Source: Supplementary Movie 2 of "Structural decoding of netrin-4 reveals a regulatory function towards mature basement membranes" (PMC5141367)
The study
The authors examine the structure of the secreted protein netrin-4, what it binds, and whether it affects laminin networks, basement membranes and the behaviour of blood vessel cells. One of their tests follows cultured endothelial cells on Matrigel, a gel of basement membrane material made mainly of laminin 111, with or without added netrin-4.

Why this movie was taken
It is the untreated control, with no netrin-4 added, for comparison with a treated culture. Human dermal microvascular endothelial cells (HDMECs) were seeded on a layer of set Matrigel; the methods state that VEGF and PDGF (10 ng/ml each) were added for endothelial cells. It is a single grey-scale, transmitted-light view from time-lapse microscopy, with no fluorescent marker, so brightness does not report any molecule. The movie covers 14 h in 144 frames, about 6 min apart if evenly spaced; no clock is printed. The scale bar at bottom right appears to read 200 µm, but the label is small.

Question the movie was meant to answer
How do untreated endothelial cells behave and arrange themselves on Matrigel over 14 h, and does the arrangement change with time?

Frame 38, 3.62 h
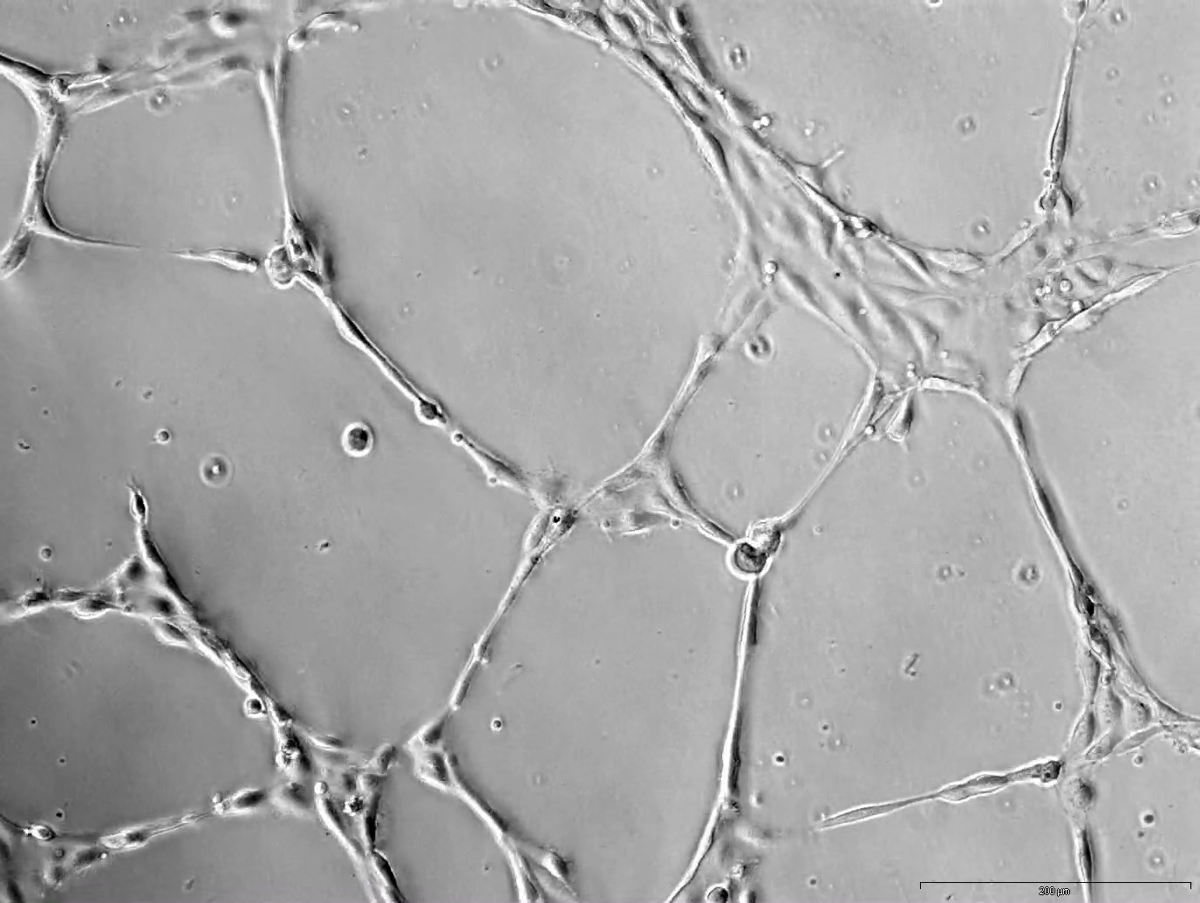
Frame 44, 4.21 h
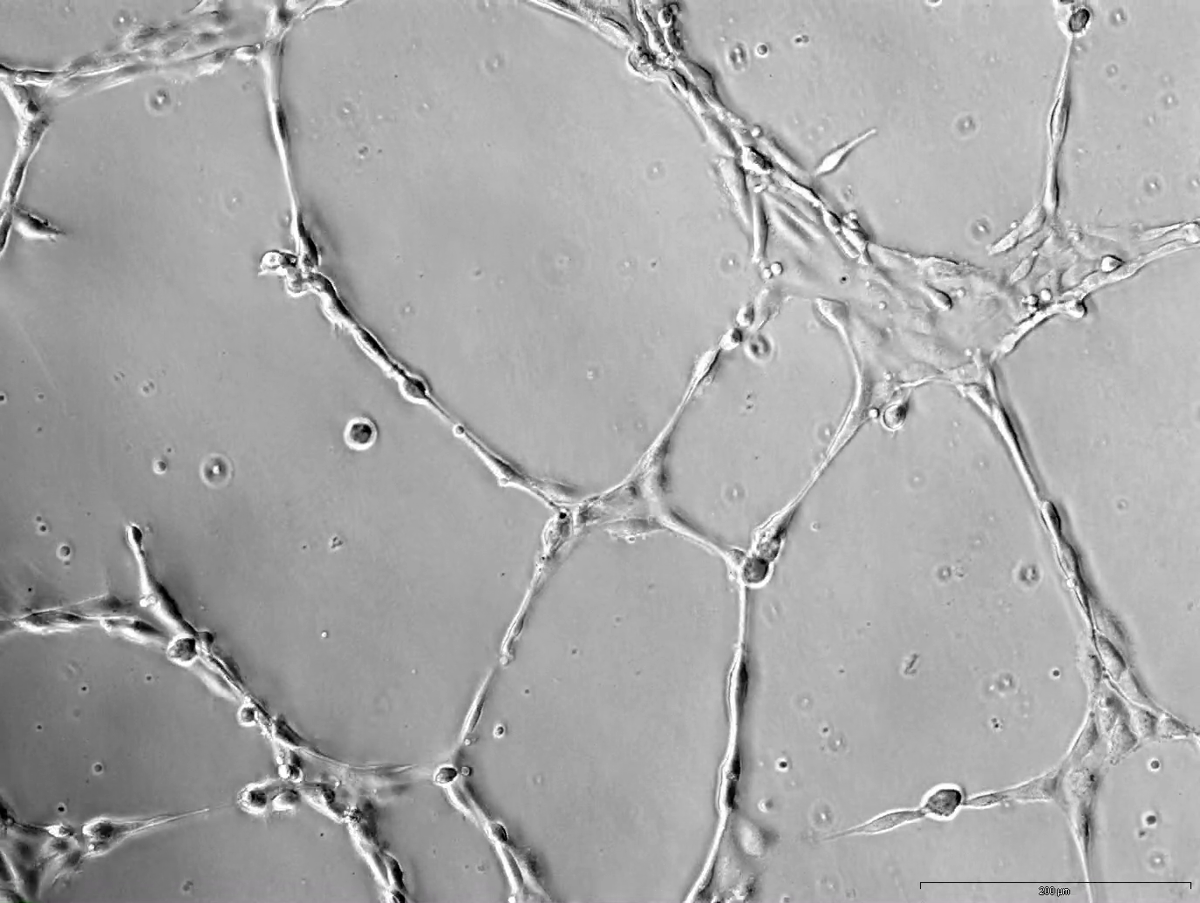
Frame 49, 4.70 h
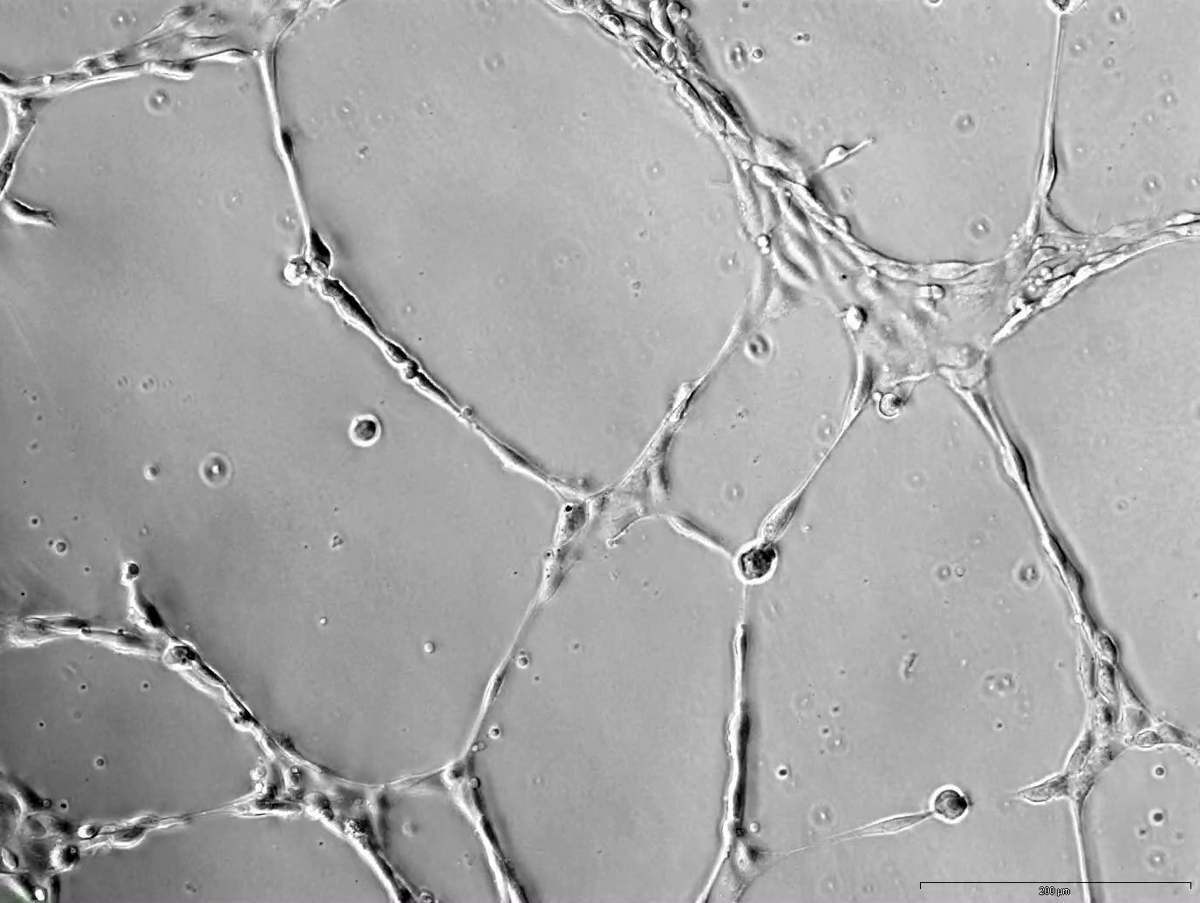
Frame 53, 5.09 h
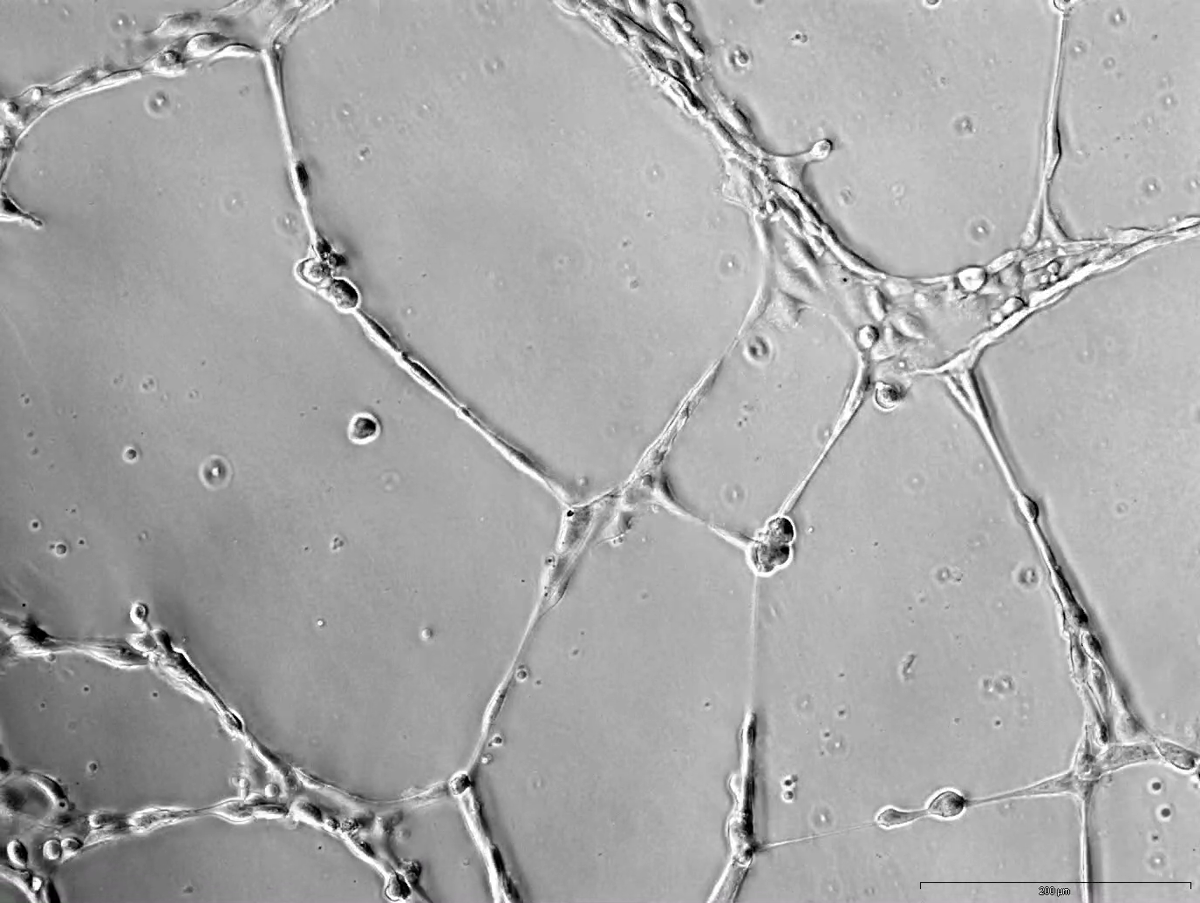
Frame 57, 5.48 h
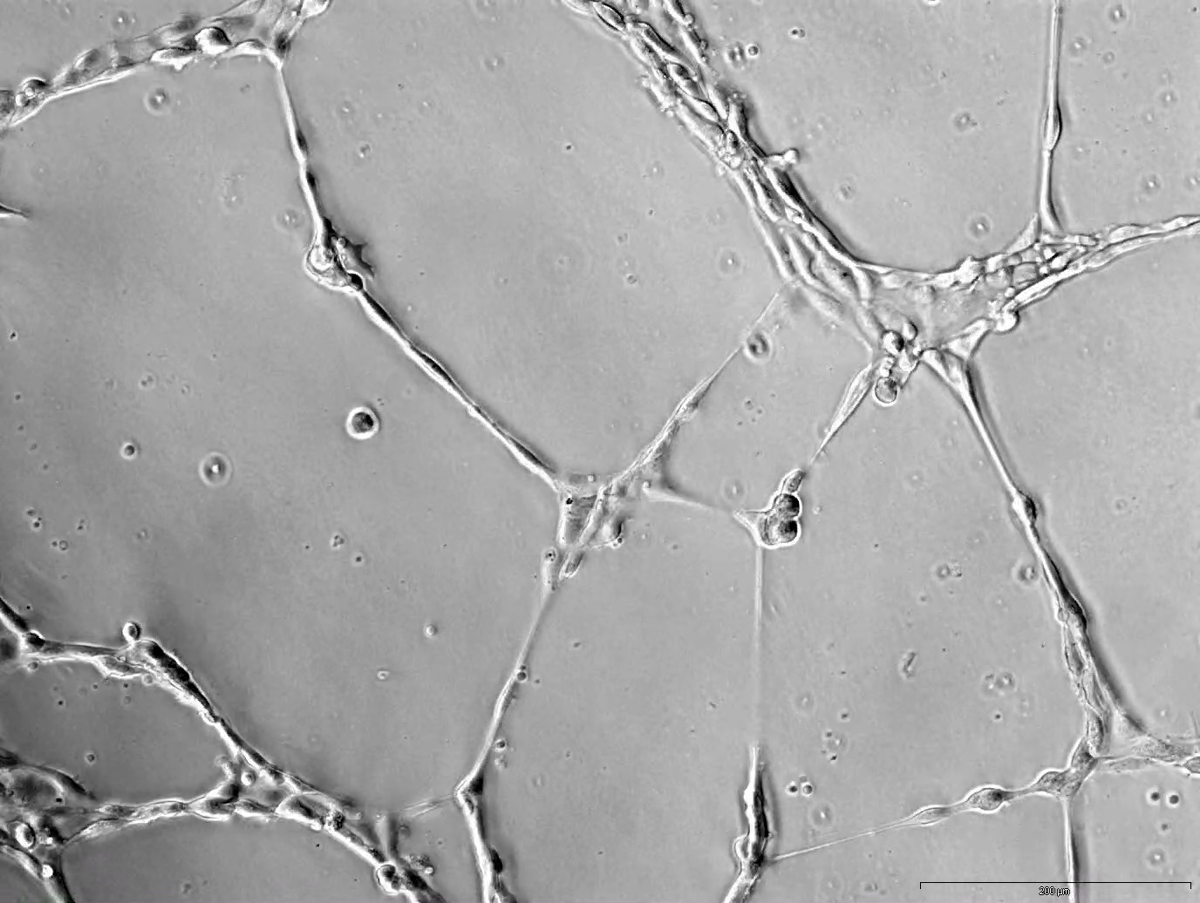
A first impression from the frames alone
A cord kink starts creeping when its side bridge breaks and keeps straightening for about 4 h. Seen in the sheets: the knot barely moves sideways from about 2.7 to 3.6 h while the bridge pulls on it. After the bridge is lost near 3.9 h, it drifts steadily away from the lost bridge, by about 60-70 µm (by eye, if the bar is 200 µm) by about 7.9 h, straightening the cord. After the diagonal cord parts near 8.2 h, the drift reverses. Inference: this is a natural force-balance experiment. The onset and reversal each match the loss of one pull, and the hours-long creep, against recoil within one frame in other spans, points to strong drag or a slowly yielding gel under the knot. The notes treat the knot as rounding and flattening and do not describe this drift. It might also forecast failure, since the diagonal cord thins as the kink straightens.

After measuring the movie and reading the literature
Cord drift only loosely follows bridge loss
In one network of blood-vessel cells on a soft gel, a bent strand moved sideways by about 50 to 65 µm over four hours around the loss of a side strand, but it had already moved in an earlier burst, sped up in stages mostly after a delay and shifted as a whole, so one event cannot show that the break caused the movement.

On a soft basement-membrane gel, endothelial cells form cords joined at nodes, and the mesh then coarsens. The first reader proposed that one event here is a natural cutting experiment: a bridge holding a kinked cord breaks, the kink creeps away for four hours, and it turns back when its other cord breaks.

What cannot be tested comes first. There is one bridge loss in one movie, with no cut, force measurement or gel marker; the netrin-4 movie keeps no such cords. Cause, drag and gel yielding are therefore untested.

Both breaks and the large movement are seen. The bridge parts between frames 40 and 41 and the diagonal cord between 84 and 85. The kink moves about 55-65 µm between them, while fixed debris registers to 1 px over the onset. At the second break the knot reverses within one frame, the upper cord turns back and the lower cord starts moving right, as expected if the lost cord had been pulling.

The onset is less clean than proposed. Sideways, the diagonal moved down-left, then jumped up-right at 2 px per frame in frames 32-36 with the bridge still attached, then nearly paused at 0.39. After the break it moved at 1.01, faster at 7 of 8 sites, burst briefly at frames 46-48, and reached a sustained 2.9 only in frames 52-60. The frame of the break ranks 12th of 46 for speed change, but the largest speed-up sits three frames later, which favours the first reader. A passive cord released from one pull should instead be fastest at once and then decay.

Nor is this mainly a kink straightening. Four sites shift together by 50-52 µm at constant cord angle. Just after the break, sites near the far node move more than those nearer the knot, and that node was already moving. Two other cords drift by about 25-40 px in overlapping hours with no matched break, one in the opposite direction. Ordinary remodelling, with the bridge at most one restraint, is the likelier account, at about 60%; a delayed release remains possible.

The paper reports late decline and plots tube counts; its stills do not address drift. The nearest work describes lacuna merging and branch movement in such networks; contractile patterning with creep and friction-limited vertex motion in axon networks are also known. What is new is only the measured course of one cord.

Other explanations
1. Bridge loss lets the cord go and a damped or yielding contact slows it (first reader; about 30%). For: near-pause in frames 36-40, faster after the break, maximal speed-up at frame 43, right direction, immediate reversal at the second break. Against: the pre-break burst; speed grows until about frame 60 rather than being greatest at release and decaying, so a passive response to a single step of unloading does not fit; movement is not centred on the knot. A delayed or permissive form survives.
2. Another unlocated pull change at frames 46-48 (about 7%): a burst of 3.9 px/frame coincides with no identified break.
3. Bulk gel flow reaching the debris, or stage artefact (under 3% together). Against: ring and debris fixed in x and registered to 1 px; other cords move in other directions. Gel dragged only beneath the cord is not excluded.
4. Cells rounding and joining the knot bias the knot centroid, but cannot shift the whole diagonal.
5. Straightening forecasts failure: cannot tell, 1 case.

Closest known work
Nearest: PMC12074657 (opened in passages): endothelial networks on Matrigel over 24 h; lacunae merge, fall in number and grow, and slow branch movement is discussed. Same: cord movement during remodelling. Differs: population averages, no single break followed. 
PMC6834294 (opened in passages): contractile cells patterning Matrigel; model with breakable tensed links on a visco-elastic base, with creep. Differs: calibrated on A431 carcinoma cells.
PMC5478281 (opened in passages): axon network vertices move to a new balance when tension changes, limited by friction. Differs: axons, adhesion-driven, about 1 µm/min.
Left as new: only the measured course of one cord around two losses. Parsa 2011 and Rüdiger 2020 are known here only through PMC12074657; PMC6327038 seen in search only.

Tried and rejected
My first conclusion, equal speed before and after the break (0.93 against 0.99 px/frame), is withdrawn: the window 33-40 mixed a burst with a near-pause. Whole-patch phase correlation and chained debris tracking before frame 36 lost lock. Minimum-cost path tracing jumps between strands, so it was not used for onset. Knot template before about frame 63 follows a sliding cell. Tracks in a check hit a ceiling at 77 px; their change points (frames 42-52) depend on window and site. No exponential time constant was fitted, because the motion accelerates.

